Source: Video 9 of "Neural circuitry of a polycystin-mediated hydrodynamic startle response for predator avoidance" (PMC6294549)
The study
The authors work with planktonic three-day-old (nectochaete) larvae of Platynereis dumerilii, which swim with bands of beating cilia and carry paired parapodia with spiny chaetae. They combine behaviour, calcium imaging, CRISPR mutants and electron microscopy of neural circuits. PKD2-1 encodes a polycystin channel.

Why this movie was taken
It accompanies predation experiments in which larvae were kept with adult Centropages typicus, a predatory copepod that detects prey by water movements. The frames are greyscale, with no fluorescent marker. The printed label gives the larval genotype: the first frame is labelled PKD2-1+/+ (wild type) and the last PKD2-1mut/mut (mutant), so the clips appear to run one after the other. The large animal with long antennae in the last frame is the copepod; which small dark objects are larvae is not labelled. Frame interval, playback speed, scale and filming conditions are not given; many frames are repeats.

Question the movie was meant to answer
What do the larva and the copepod do during an encounter, and does this differ between the two larval genotypes?

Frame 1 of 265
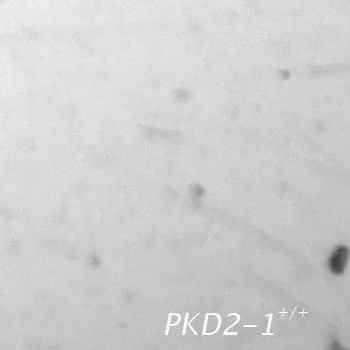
The system is a predator–prey pair in which each animal can sense the other through moving water. The three-day-old Platynereis larva swims with bands of beating cilia, and this beating also disturbs the surrounding water. Centropages is known to pick up such disturbances with mechanosensory setae on its long antennules, then strike. The larva has its own possible warning: an approaching copepod pushes water ahead of it, and ciliated sensory neurons could convert that flow into a nerve signal. In annelid larvae of this kind, such signals can stop the cilia and make muscles raise the parapodia, spreading the chaetae. Arrest would quieten the larva's wake, while spread chaetae might make it hard to grasp. PKD2-1, a polycystin channel, is a candidate part of the flow sensor, so comparing genotypes asks whether losing it changes the encounter.

These larvae are wild type, with the channel intact. No encounter is recognisable yet: no complete copepod with spread antennae is visible. One compact dark body near the edge, well separated from the others, is probably a larva, but chaetae and cilia are not resolved, so its posture cannot be judged. The smaller blurred spots and faint streaks cannot be identified, and one frame cannot show who is swimming.

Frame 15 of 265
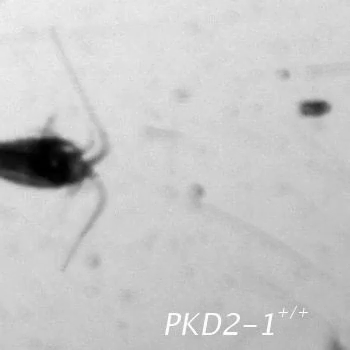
The encounter is now set up: a copepod cruises in head first while a second larva swims from the opposite side, so each animal's motion brings the other closer. The copepod's antennules stay spread, curving back at their ends, through the whole approach. In copepods generally, escape or attack jumps fold them against the body, so this looks like cruising, probably driven by beating head appendages, with the flow-sensing setae held out to scan the water.

The larva that was at the edge leaves as this newcomer enters, so they are different animals. The newcomer keeps advancing with a slim, smooth outline, suggesting ciliary propulsion is still on and its parapodia are not spread. About six larval lengths still separate it from the antennules, and probably neither animal has yet felt enough flow to react. Both take larger steps at the end, which fits uneven frame timing better than a strike.

The smaller spots and streaks stayed put, so they are not swimming larvae.

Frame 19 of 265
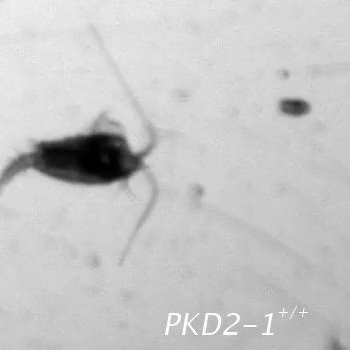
The encounter tightens because neither animal has changed its behaviour: the copepod keeps cruising and the wild-type larva keeps swimming toward it, cutting the gap from about six larval lengths to four. The copepod supplies most of this closure, covering more than twice the larva's distance.

The copepod's head appendages are in different positions in each view: one held forward beside the antennule base is no longer there in the latest, and a broader, folded pair lies against the flank. Such limbs do drive swimming in Centropages, but they beat at about 50 strokes per second (PMC10336373), probably too fast for views like these to follow one stroke, so the pose cannot be tied to the copepod's latest longer step. The antennules stay spread, so this is not a strike. The abdomen, now in view, is bent to one side, perhaps for steering or balance.

The larva's smooth outline and continued advance suggest its cilia are still beating. Any flow reaching its sensory neurons is probably still below the threshold for arrest.

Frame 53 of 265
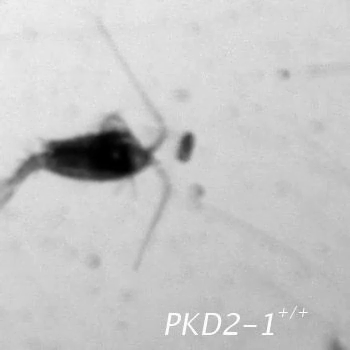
The copepod stops cruising and holds still, so the wild-type larva now closes the gap by its own swimming. After one last short advance, the copepod's body stays in place with antennules spread and the flank appendages folded in one position, as expected if the swimming limbs have stopped. Centropages is known to alternate brief swimming bouts with pauses in which it sinks passively (PMC10336373), so this may be its normal rhythm. Whether the quieter water helps its setae detect prey is a guess.

The larva bends its path through about a right angle, ending across the front of the head, within about one body length. It slows by roughly a third as the turn begins, then regains most of its pace on the new heading. Its body axis turns with its path, which suggests continued ciliary swimming rather than passive drift. Active steering, the curve of normal swimming or weak residual flow could each cause the turn.

The outline remains slim, with no spread chaetae or lasting arrest. Closeness alone has not triggered a startle, perhaps because a still predator moves too little water to stimulate the sensory neurons. Meanwhile, the larva's wake probably reaches the antennules, but no strike has begun.

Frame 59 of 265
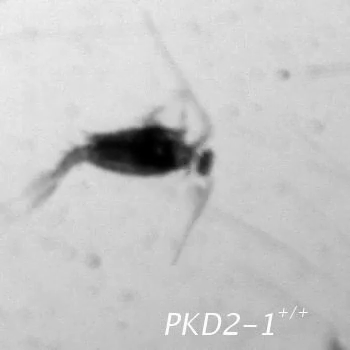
The copepod ends its pause and accelerates into the wild-type larva, closing the gap until its head almost touches the prey. Its head appendages leave their resting fold while the body barely moves, so the limbs restart before the advance. The body then moves about half a larval length in one view and nearly a full length in the next, with the limbs in a different pose each time. That last step matches the fastest part of the earlier cruise. The antennules remain spread and no capture is visible, so this could be renewed swimming or the opening of an attack.

The larva's own travel now fades: its progress along its body axis shrinks step by step to little, while it shifts sideways, in the copepod's direction. That sideways shift is probably water pushed ahead of the head, or contact. The lost forward travel could mean that this flow has excited the sensory neurons and stopped the cilia, but the push alone might also explain it. Spread chaetae are still not visible, so a full startle is not established.

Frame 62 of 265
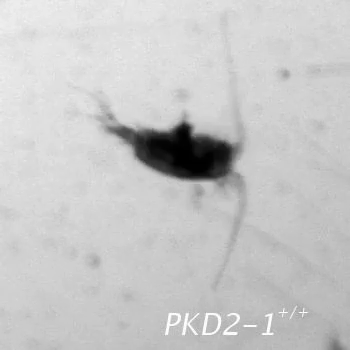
The copepod's accelerating approach ends in a lunge that reaches the wild-type larva and has probably seized it. The first step, about one larval length, is its longest so far in this approach; the body tilts and the abdomen straightens during it. The abdomen then swings across to the other side in the shorter second step, perhaps helping the body brake or pivot. The antennules swing forward rather than folding back, so folded antennules are too strict a cue for recognising an attack at this range.

The larva is first pressed against the front of the head and carried forward with it. It then no longer shows as a separate body. The head end looks blunt, and a short dark projection stands out from the middle of the copepod's flank. That projection could be its swimming legs in mid-stroke, or the larva itself drawn back beneath the trunk; the two cannot be told apart. The larva may be among the limbs, although overlap could simply hide it. Swallowing is not shown.

Contact and flow should now strongly stimulate its sensory neurons, but cilia and chaetae cannot be judged. If the larva has spread its chaetae, their protection may matter now, during handling.

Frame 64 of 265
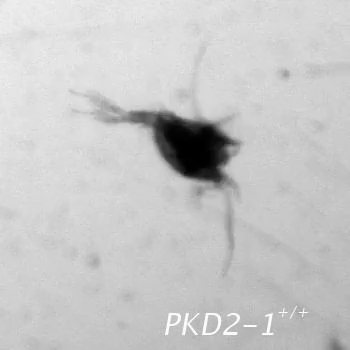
The copepod's lunge has given way to a turn nearly on the spot, probably the start of handling the wild-type larva. The front of its body hardly advances while the rear swings up behind it, and the trunk looks shorter and deeper. Both antennules also look shorter and the tail fan opens to view, so the animal has probably pitched and rolled out of the plane rather than contracted.

The dark projection at mid-flank is gone, and pointed limbs now splay around a notch at the front of the head. They could be head appendages and mouthparts opening around prey, or the same limbs swinging forward for another stroke.

No larva appears outside the copepod, which is consistent with capture, though the dark body could hide it. Neither swallowing nor release is visible. Whether spread chaetae are making the larva hard to handle remains a guess, since its posture cannot be seen.

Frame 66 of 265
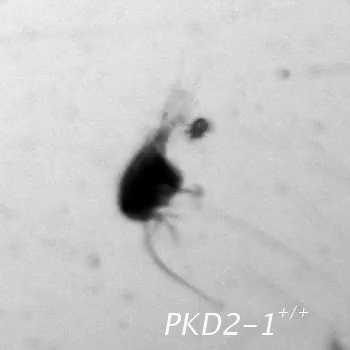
The wild-type larva is free again: the copepod has turned its head away and left the larva outside its body, beside its tail. The larva lies where the copepod's limb-bearing flank was one view earlier, about half a larval length from where the dark mid-flank projection stood during the lunge. The copepod has meanwhile swung through roughly a right angle and shifted backward. The larva had therefore been beneath the trunk or among its limbs, and this fits release or rejection by a withdrawing predator better than escape by larval swimming. It was not swallowed, and brief contact, with the larva only hidden by the copepod's body, remains possible in place of a true seizure.

The larva looks shorter and has a ragged, bristly fringe, unlike its slim outline while swimming. This is the first good sign of a startle posture, with muscles probably contracting the body and raising the parapodia to spread the chaetae, although individual bristles are not resolved and blur adds to the fringe. Chaetae pressing on the mouthparts could make the prey hard to hold, but failed handling alone could also explain the release. Ciliary arrest still cannot be judged.

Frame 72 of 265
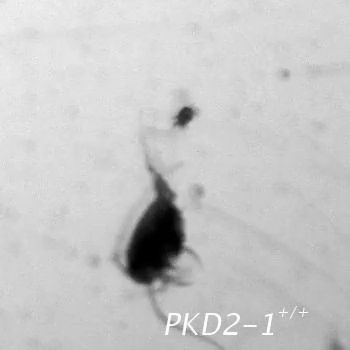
The copepod abandons the wild-type larva instead of striking again, and it moves off head first with its tail toward the prey. Its steps lengthen with each view, while the limbs near its head keep changing position, consistent with renewed rowing. One antennule still points ahead and the other now lies back along the body, perhaps partly because the animal has rolled. This is accelerating departure, but not clearly an escape jump.

The larva stays compact and keeps its fringe, now with separate points projecting from its corners. Persistence across several views makes blur a weaker explanation and strengthens the reading of raised parapodia with spread chaetae. The larva shifts by just under a body length, mostly sideways to its long axis and away from the copepod. That looks like drift, probably in water pushed back by the predator, so forward ciliary swimming has not visibly resumed. Sustained ciliary arrest would fit, though the cilia remain unresolved. Intact PKD2-1 may have helped trigger this posture, but only the mutant comparison can test that.

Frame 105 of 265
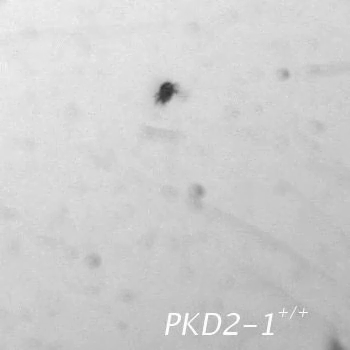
The copepod leaves in one sudden jump, and the wild-type larva survives the encounter. In a single step of about three larval lengths the copepod turns its body onto an oblique course and nearly clears the view with its tail setae trailing. It then glides out more slowly over the following views, without circling back. A jump followed by a glide fits either rejection of awkward prey or a startle of its own, and its limbs are too far out of view to show how it was driven.

The larva first keeps sliding sideways, in shrinking steps, as drift in a dying wake would. Once the copepod is gone it changes direction and advances roughly along its body axis, covering under a body length while its steps gradually double. A dying wake should not speed up, so the cilia have probably started to beat again, although residual flow could contribute to the first movement.

The pointed fringe remains throughout, so the parapodia are probably still partly raised. If so, the locomotor cilia recover before the muscles fully relax, leaving the chaetae spread after the threat has gone.

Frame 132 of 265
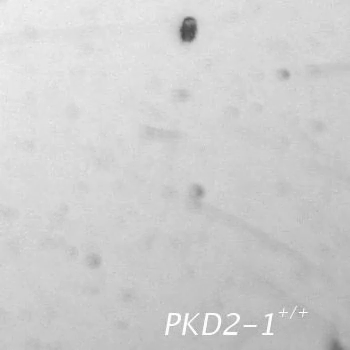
The wild-type larva ends its bristling and returns to swimming. It advances slowly at first, then more than doubles its pace, covering about two and a half body lengths in all. The path curves gently and the body axis turns with it. Since a dying wake would slow the larva, this acceleration strongly supports renewed ciliary beating. Its final pace is still well below that of its steady swim toward the copepod, so propulsion may not be fully restored.

The bristly fringe shrinks over the same period. Its side points go first and those at the trailing end last, leaving a smooth outline. The muscles have probably folded the parapodia and chaetae back against the body, which would reduce drag and help explain the faster travel. The body does not regain its earlier slim shape: it stays about a sixth shorter, with a paler front end. Either the body-wall muscles have not fully relaxed, or the larva is tilted out of the plane. The loss of the fringe makes injury a poor explanation for it. The slow advance with chaetae still out supports cilia restarting before the parapodia fold.

With no predator in view, the flow sensors are probably no longer stimulated. How PKD2-1 contributes still awaits the mutant.

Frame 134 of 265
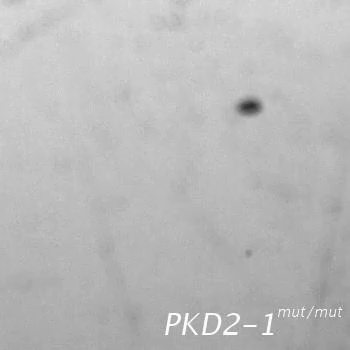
The system is now a different larva, a PKD2-1 mutant, before any predator has come into view, so nothing here continues the wild-type larva's recovery. The single dark oval body is probably this larva. Its outline is compact and smooth, with no pointed fringe, which fits folded parapodia and the unstartled posture the wild type showed before its attack. The body is slightly out of focus, which could hide fine chaetae, and one view cannot show whether its cilia are beating.

Without a working polycystin channel, the ciliated sensory neurons may convert water movement into a weaker signal or none. If so, the muscles would not raise the parapodia when a copepod pushes water at the larva, and it would stay smooth and perhaps easier to grasp. If it bristles as the wild type did, the channel is not essential for that posture. Either way, one encounter per genotype can illustrate a difference but not establish it.

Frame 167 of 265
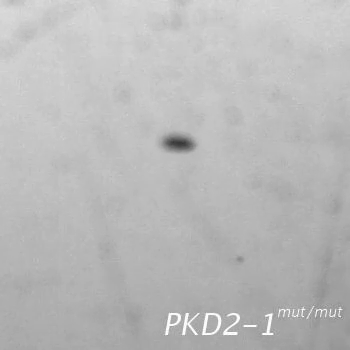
The PKD2-1 mutant is swimming freely, so losing this channel has not abolished ciliary propulsion. The larva covers a little over two body lengths along a shallow S-shaped path, and its body axis largely swings with its heading. A nearby speck drifts roughly the same way but only about an eighth as far, so water movement alone does not explain the travel.

The larva speeds up, then slows to about a third of its earlier cruising pace. Its outline shortens as the slowing begins, then lengthens again to its full extent while the travel stays at its slowest. Annelid larvae often swim in helices, so a tilt out of the plane may explain the brief shortening, but it cannot hide forward motion once the body lies flat in view. Weaker or interrupted ciliary beating is the likelier cause of the slow phase.

The outline stays smooth, without the wild type's startle fringe, but no copepod is in view. With no visible predator stimulus, this says nothing yet about flow sensing. It does provide a baseline: a failure to bristle later could not simply be blamed on an inactive larva.

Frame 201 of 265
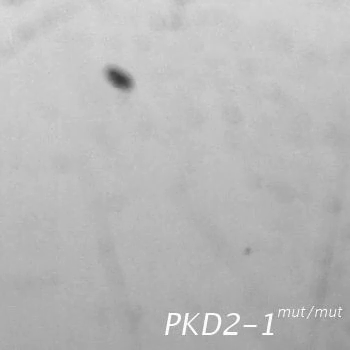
The PKD2-1 mutant turns almost on the spot, then swims off on the new heading, so it still steers and changes speed without the channel. Its body axis first swings steadily while it barely advances, continuing the slow phase already under way. It then moves over three times as far per view, slows slightly and curves back, covering nearly three body lengths with its axis close to its heading. A nearby speck moves only about a ninth as far and in a different direction, again favouring self-propulsion over drift.

The slow turn comes with the body at full length, so the larva lies in the plane and its pause is real; weaker or uneven ciliary beating remains the likely cause. In larvae like these, neurons can pause and restart cilia spontaneously (PMC5531833).

The outline broadens during the faster swimming, probably through rolling or defocus. No fringe appears, and the speed argues against startle. With no copepod in view, flow sensing remains untested.

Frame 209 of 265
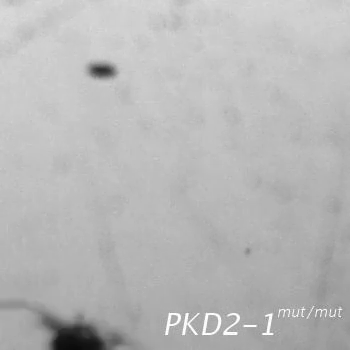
The test begins: a copepod arrives head first, with its antennules spread to either side, and heads toward the half of the water holding the PKD2-1 mutant larva. Its antennules show first, then the front of its body surges in by roughly a larval length in one step. The larva makes one of its smaller steps over that same interval, so uneven frame timing is a poor explanation; this is probably a strong stroke of the swimming limbs. The spread antennules suggest fast cruising rather than an attack.

The larva covers just over half a body length and curves gently, its axis turning with its path, so its cilia are probably still beating. Its last step shortens slightly, too little to call arrest, and no fringe appears.

About eight larval lengths still separate them, and the speck between them does not visibly move. Little of the copepod's flow has probably reached the larva, so the missing startle cannot yet be blamed on the mutation; the wild type also stayed smooth at this range.

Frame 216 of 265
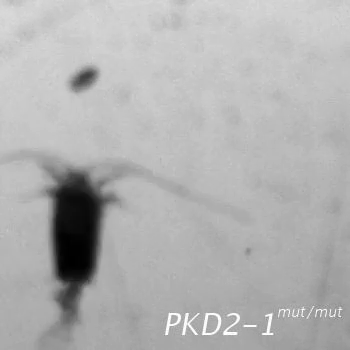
The copepod bears down on the PKD2-1 mutant larva in pulses, cutting the gap from about eight larval lengths to between two and three and supplying nearly all of that closure. It surges, advances much less with its head appendages splayed, then makes two more long steps. Those limbs lie swept back against the flanks after the first of these and stick out again after the next. They are clearly active, but they probably beat several times between views, so poses cannot be matched to single strokes. The antennules stay spread, so this is still a fast approach, not a clear strike.

The larva covers about two-thirds of a body length in fairly even steps, so its cilia are probably still beating. Its curve continues, with the body axis turning partly toward the copepod; no avoidance is visible. Its outline stays smooth. A flow signal may be missing, but the wild type was also smooth even closer to a paused copepod. The speck near one antennule barely shifts, although it lies to the side and cannot report flow ahead of the head.

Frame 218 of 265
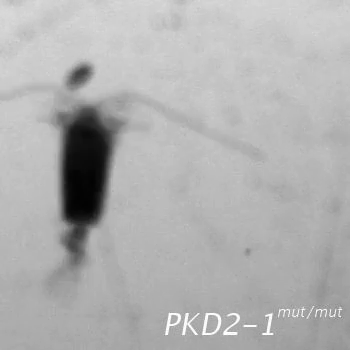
The copepod surges to within one body length of the PKD2-1 mutant larva, so the predator's bow flow has probably now reached the prey. Its head advances about two larval lengths, roughly ten times the larva's own shift, with the head appendages still splayed and the antennules spread. This looks like another fast rowing advance that could lead into a strike, but no capture is visible. The larva's near end almost overlaps one antennule base, though depth is unknown.

The larva moves only about a sixth of its length, mostly sideways to its body axis and away from the head, while turning slightly. That suggests displaced water is pushing it. Continued swimming combined with the push, or a push with the cilia stopped, would give much the same shift.

Its outline remains smooth, without visible raised parapodia. This fits a missing flow signal better than before, because a stimulus is now likely, but the wild type also showed no fringe just before contact.

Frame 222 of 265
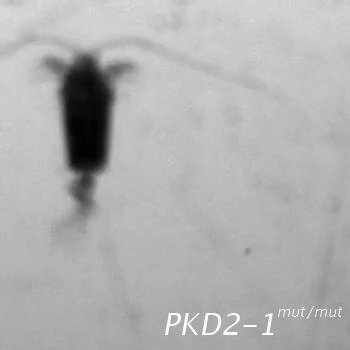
The copepod drives over the PKD2-1 mutant larva's position and has probably captured it among its mouthparts. Its head advances just over one larval length, then less than half as far. The larva vanishes during the first, longer step and does not reappear outside the predator. The body could simply be hiding it, as it briefly did with the wild type, so neither ingestion nor survival is established.

The copepod's head appendages first splay out at several angles, perhaps opening around the prey, then settle into one clear pair held sideways. An ordinary rowing stroke could look similar. The antennules stay spread and the trunk holds its course, without the abdominal whip and turn seen in the wild-type attack.

The larva showed no fringe when last visible. A missing flow signal could have left its chaetae folded and made it easier to grasp, but the hidden larva may have bristled on contact.

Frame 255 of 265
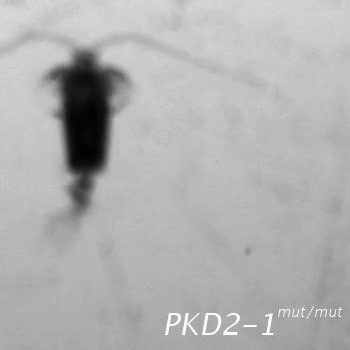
The copepod stops advancing where the PKD2-1 mutant larva disappeared, which could be handling of the prey or simply a pause between swims. Its trunk slips slowly backward by a small fraction of its length, then recovers all of that, while its antennules stay spread. The head appendages curl backward early and then shift little during the slip, much as the wild-type's predator folded its limbs when it paused. Centropages normally stops beating these limbs and sinks between swimming bouts (PMC10336373). Later, a pale, fan-like structure unfolds along one flank, with glimpses of another and a small projection on the other side. These are probably setose limbs beneath the head. The lost ground is regained as they become active, so they are pushing water back, and they could also be working on prey. The small projection could be a limb tip or part of the larva.

No larva reappears beside the copepod, which supports capture, although a larva above or below the trunk could remain hidden and swallowing is not visible. The wild-type encounter soon ended with turning and release; here the predator neither turns away nor withdraws. That fits a missing flow signal leaving the mutant's chaetae folded and the prey easier to hold, but its posture is hidden, and differences in strike angle or contact could also explain the outcome.

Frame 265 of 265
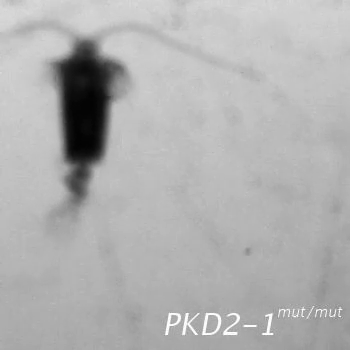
The copepod keeps beating its limbs and its recovery turns into a forward creep, with no sign that it is rejecting the PKD2-1 mutant larva. The pale fan beside its flank swings back, folds almost out of sight, then opens again, so the limb is in repeated motion. The small projection on the other flank vanishes with that fold and is probably a limb tip, not part of the larva. The body gains about a tenth of the trunk's length, with the antennules still spread. This looks like swimming starting again after a pause. Handling prey could go on at the same time, but the beating does not prove a meal.

The larva stays hidden to the end, making capture likely but leaving ingestion unproven. The wild type bristled and was released; the mutant showed no bristling while visible and never reappeared. That fits PKD2-1 converting predator flow into a protective startle, although one encounter per genotype cannot establish it.

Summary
Predator and larva meet through moving water. The copepod's advance pushes on the larva, whose flow-sensing neurons could trigger raised parapodia, spread chaetae and ciliary arrest. Times are frame numbers because no interval is given.

The wild-type larva stayed slim and swimming as the copepod cruised in (15–19), even within about one body length of the paused predator (53). Its forward travel faded as the copepod accelerated closer (59). The copepod lunged (62) and the larva was hidden, then reappeared with a bristly fringe (66) as the predator turned. The copepod moved off, then left in one jump and a glide (72–85). The larva drifted, then advanced with the fringe still out, and became smooth as it sped up (105–132), though it stayed shorter than before the attack.

The PKD2-1 mutant swam and steered well enough to cover several body lengths, with one slow turn (134–201). A copepod approached in surges (209–218) and the larva stayed smooth even while probably pushed by water. It vanished at the head (222). The copepod stopped, slipped back slightly, then crept forward as its limbs beat (224–265); the larva never reappeared, so capture is likely.

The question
The movie answers this partly. The wild-type larva took on a bristly posture, probably spread chaetae, and survived while the copepod withdrew (62–105). The mutant showed no fringe at close range and disappeared at the copepod's head, with no visible release (218–265). This fits PKD2-1 helping to turn predator flow into a protective startle.

Three gaps remain. The wild-type fringe was first visible only after contact, so touch could have triggered it. The mutant's posture was hidden at that same stage, and its ingestion was not seen; the copepod's stop and limb beating also match the ordinary pauses and swims of Centropages (PMC10336373). One encounter per genotype, with different approach angles and speeds, cannot establish a genotype effect. Cilia were never resolved.

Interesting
1. The wild-type larva seemed to regain propulsion before its fringe folded (83–121). Cilia and muscles may recover on separate schedules. I am fairly sure, because its steps grew with no predator near, and a freely swimming startled larva in the study's Video 1 also moves off while its chaetae are still folding. High-speed imaging of cilia and parapodia after a controlled water pulse, with calcium imaging of ciliary motor neurons and muscles, would test it.

2. The wild-type larva passed close to a paused copepod without bristling (53). Startle may depend on flow strength, not nearness: in the study's Video 2, weak stimulation stops the cilia and only stronger stimulation raises the parapodia. Pausing could therefore hide the predator. The behaviour is clear but the cause is a guess. Particle tracking around pausing and swimming copepods, plus matched flows from a probe, would test it.

3. The copepod turned away after contact and then jumped off (66–85). Chaetae may make the prey awkward, or sudden bristling may startle the predator. Withdrawal is clear; its cause is uncertain. Offering larvae with trimmed chaetae or blocked muscles, filmed at the mouthparts, would separate these.

